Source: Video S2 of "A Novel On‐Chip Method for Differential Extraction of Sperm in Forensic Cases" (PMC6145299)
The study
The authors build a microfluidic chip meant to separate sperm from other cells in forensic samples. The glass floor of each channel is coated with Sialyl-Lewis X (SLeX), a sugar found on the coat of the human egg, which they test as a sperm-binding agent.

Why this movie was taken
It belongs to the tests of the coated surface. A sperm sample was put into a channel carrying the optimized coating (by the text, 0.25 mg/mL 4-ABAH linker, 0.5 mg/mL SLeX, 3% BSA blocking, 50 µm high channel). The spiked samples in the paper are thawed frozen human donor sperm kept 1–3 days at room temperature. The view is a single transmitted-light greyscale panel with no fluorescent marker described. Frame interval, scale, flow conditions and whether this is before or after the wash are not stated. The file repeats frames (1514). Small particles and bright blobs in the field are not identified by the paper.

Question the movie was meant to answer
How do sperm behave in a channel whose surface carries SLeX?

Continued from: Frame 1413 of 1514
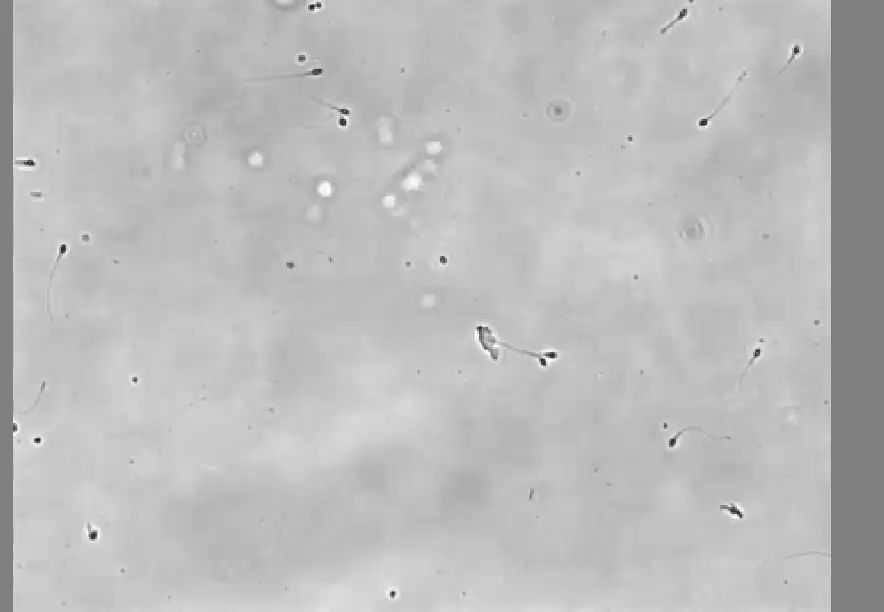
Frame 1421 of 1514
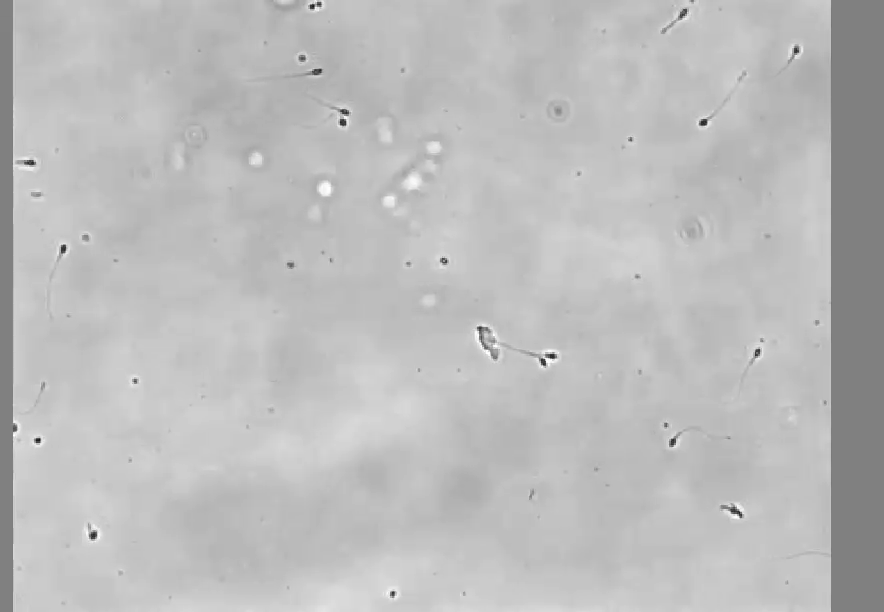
The sperm stay where they were, and the loosely held cells show no new slip or turn over these two distinct image steps. The right-hand cell's head keeps its place beside the neighbouring particle, so its earlier slip was a slow creep, not the start of a release. Small particles shift by tiny steps in differing directions, including a faint speck near the middle that hovers beside a stationary one, as expected for diffusion in nearly still fluid.

Both heads of the upper pair carry a flagellum: the lower head's is a faint curved line lying partly out of focus, which has been traceable since the first frames. It keeps much the same curve, with no sign of beating. The arched-tail cell and the inner head beside the clump are unchanged, so this pause adds no evidence for SLeX binding over nonspecific sticking.

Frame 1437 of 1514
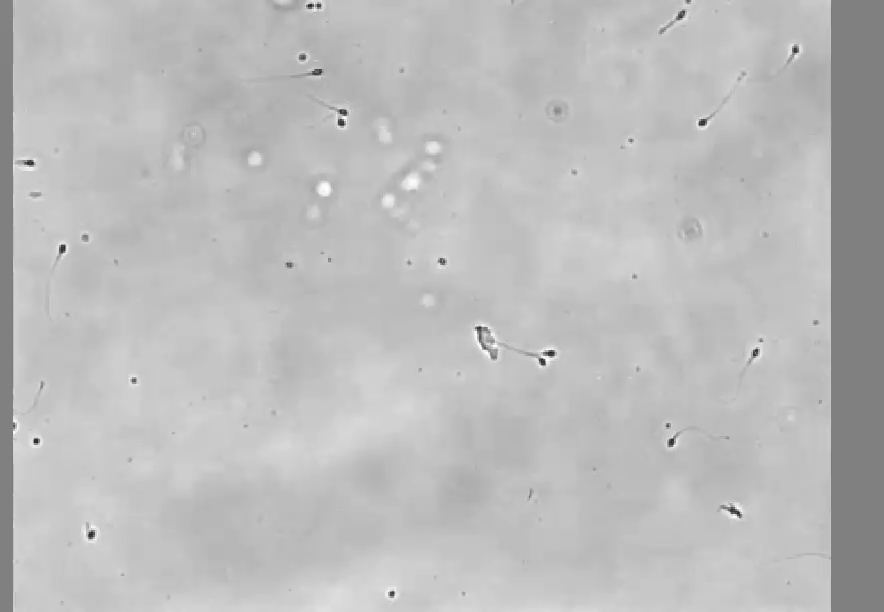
The sperm remain held and none swims, but one head stays restless. In the clump-linked pair, the outer head tilts away from its partner by roughly a quarter of a head length, while the partner and the clump make only the small step shared by the whole field. This is one more swing of the rocking it has shown since the start, not a new loosening: it starts from one rest position, tilts to the same side and falls back, often from one image to the next. A head hinged at its neck or tail, with few SLeX bonds of its own, could rattle thermally in this way. Yet it moves faster than even the loosest cells jitter, so twitching by a weakly active flagellum is a real alternative. No bend is seen travelling along the tail that joins the pair to the clump.

The joined particles at the top edge rotate until level, and the particle above the arched-tail cell drifts against the shared step, so Brownian motion continues. The arched-tail cell and the left long-tailed cell hold position and shape. SLeX binding and nonspecific sticking remain equally possible.

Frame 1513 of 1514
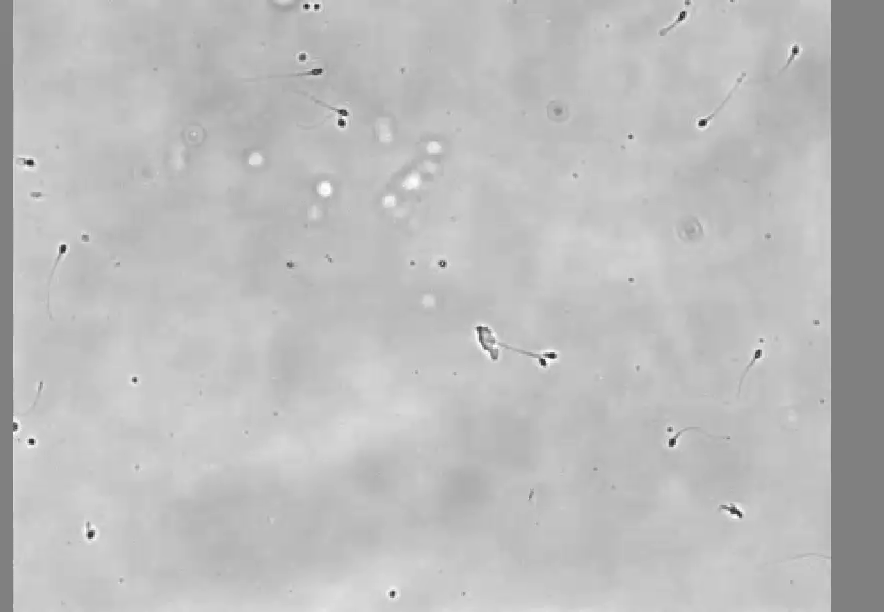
The sperm end the movie still held and with no sign of swimming. In the clump-linked pair, the outer head ends back near its partner after swinging out and in several more times, while the partner and clump stay put. That restless, reversible rocking suits a head hinged at its neck or tail; thermal motion may be enough, but weak residual flagellar activity cannot be excluded in this one cell.

The right-hand cell creeps back slightly, by about a quarter of a head length, and its distal flagellum swings inward and straightens; with no bend travelling along it, a slack tail on a loosely held head remains likelier than a beat. The curved line at the lower head of the upper pair persists, supporting a flagellum there.

A head-sized particle near the left edge drifts against the shared step, whereas the arched-tail and long-tailed left cells hold. The coated floor thus retains mostly inactive sperm unevenly, which is compatible with SLeX binding but does not demonstrate it without an uncoated control or a stronger pull.

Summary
Human sperm rest on glass carrying SLeX, an egg-coat sugar that could hold their heads; dynein-driven flagella would normally pull against such bonds. Here no cell swims, and no bend visibly travels along any flagellum. Freezing and storage probably left these cells inactive, although the unknown frame rate could hide slow or intermittent beating.

From frame 1 to 1513 the cells behave in three ways. The arched-tail cell, the head of the long-tailed left cell and the inner head of the clump-linked pair are anchored, wandering by no more than about a tenth of a head length. The two long-tailed cells near the top right corner wander within about half a head length and return, as on a tether. The rest creep: by frame 369 the left-edge cell has slipped, by 897 the upper pair and straight-tailed cell have moved about a head length, and the right-hand cell is still slipping at 1413.

Over the whole movie these loose cells end displaced by one to two head lengths toward the same side, roughly as far on average as free particles drift. Brownian motion with a weak drift of the fluid fits, and it implies that the floor holds them little. One head is different: the outer head beside the clump rocks from image to image throughout (29, 97, 1225, 1437).

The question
The movie answers partly. Sperm on this coated floor stay in view without swimming, and they are retained unevenly: some heads hold throughout (frames 1 and 1513), whereas others creep or pivot (369, 897, 1221, 1413). The left cell's swinging tail and still head (897 to 1221) fit head tethering.

It does not show that SLeX causes the retention. Inactive cells would also settle and stick nonspecifically, and some particles, not known to be sperm, stay equally still. There is no uncoated channel, no competing free SLeX and no strong flow. Because no cell swims, the movie also cannot show how motile sperm would behave.

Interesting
1. Anchored, tethered and loose cells coexist on the same floor. Sperm may differ in acrosome or membrane state, or the coating may be patchy; one proposed SLeX-binding protein shifts toward the acrosomal surface during capacitation and is on only about a fifth of sperm (PMC8329450). I am confident of the difference, not of its cause. Acrosome and viability stains, a map of SLeX density and stepped flow could separate these, compared with uncoated floors and free SLeX.

2. The outer head beside the clump rocks by up to half a head length between images, always to the same side of its rest position, while its partner is still. It moves faster than even the unattached cells jitter. A hinged head rattling thermally or a weakly beating flagellum could do this. I am sure of the rocking, unsure of its source; faster imaging and ATP depletion would decide.

3. The upper head-to-head pair travels more than a head length while keeping its spacing. The cells probably adhere to each other more firmly than to the floor, perhaps through freeze-damaged membranes, leaked DNA or antibodies. I am fairly sure they are joined. DNase, antibody tests and fresh-versus-thawed samples would discriminate.

4. Near the left margin, a curved flagellum with a thicker end shows no clear head and drifts as the loose cells do. It could be a detached tail, which would lack the head contacts SLeX is expected to use and the nuclear DNA that forensics needs. I am unsure, because its head may be out of focus. DNA and mitochondrial stains with focal stacks would decide.

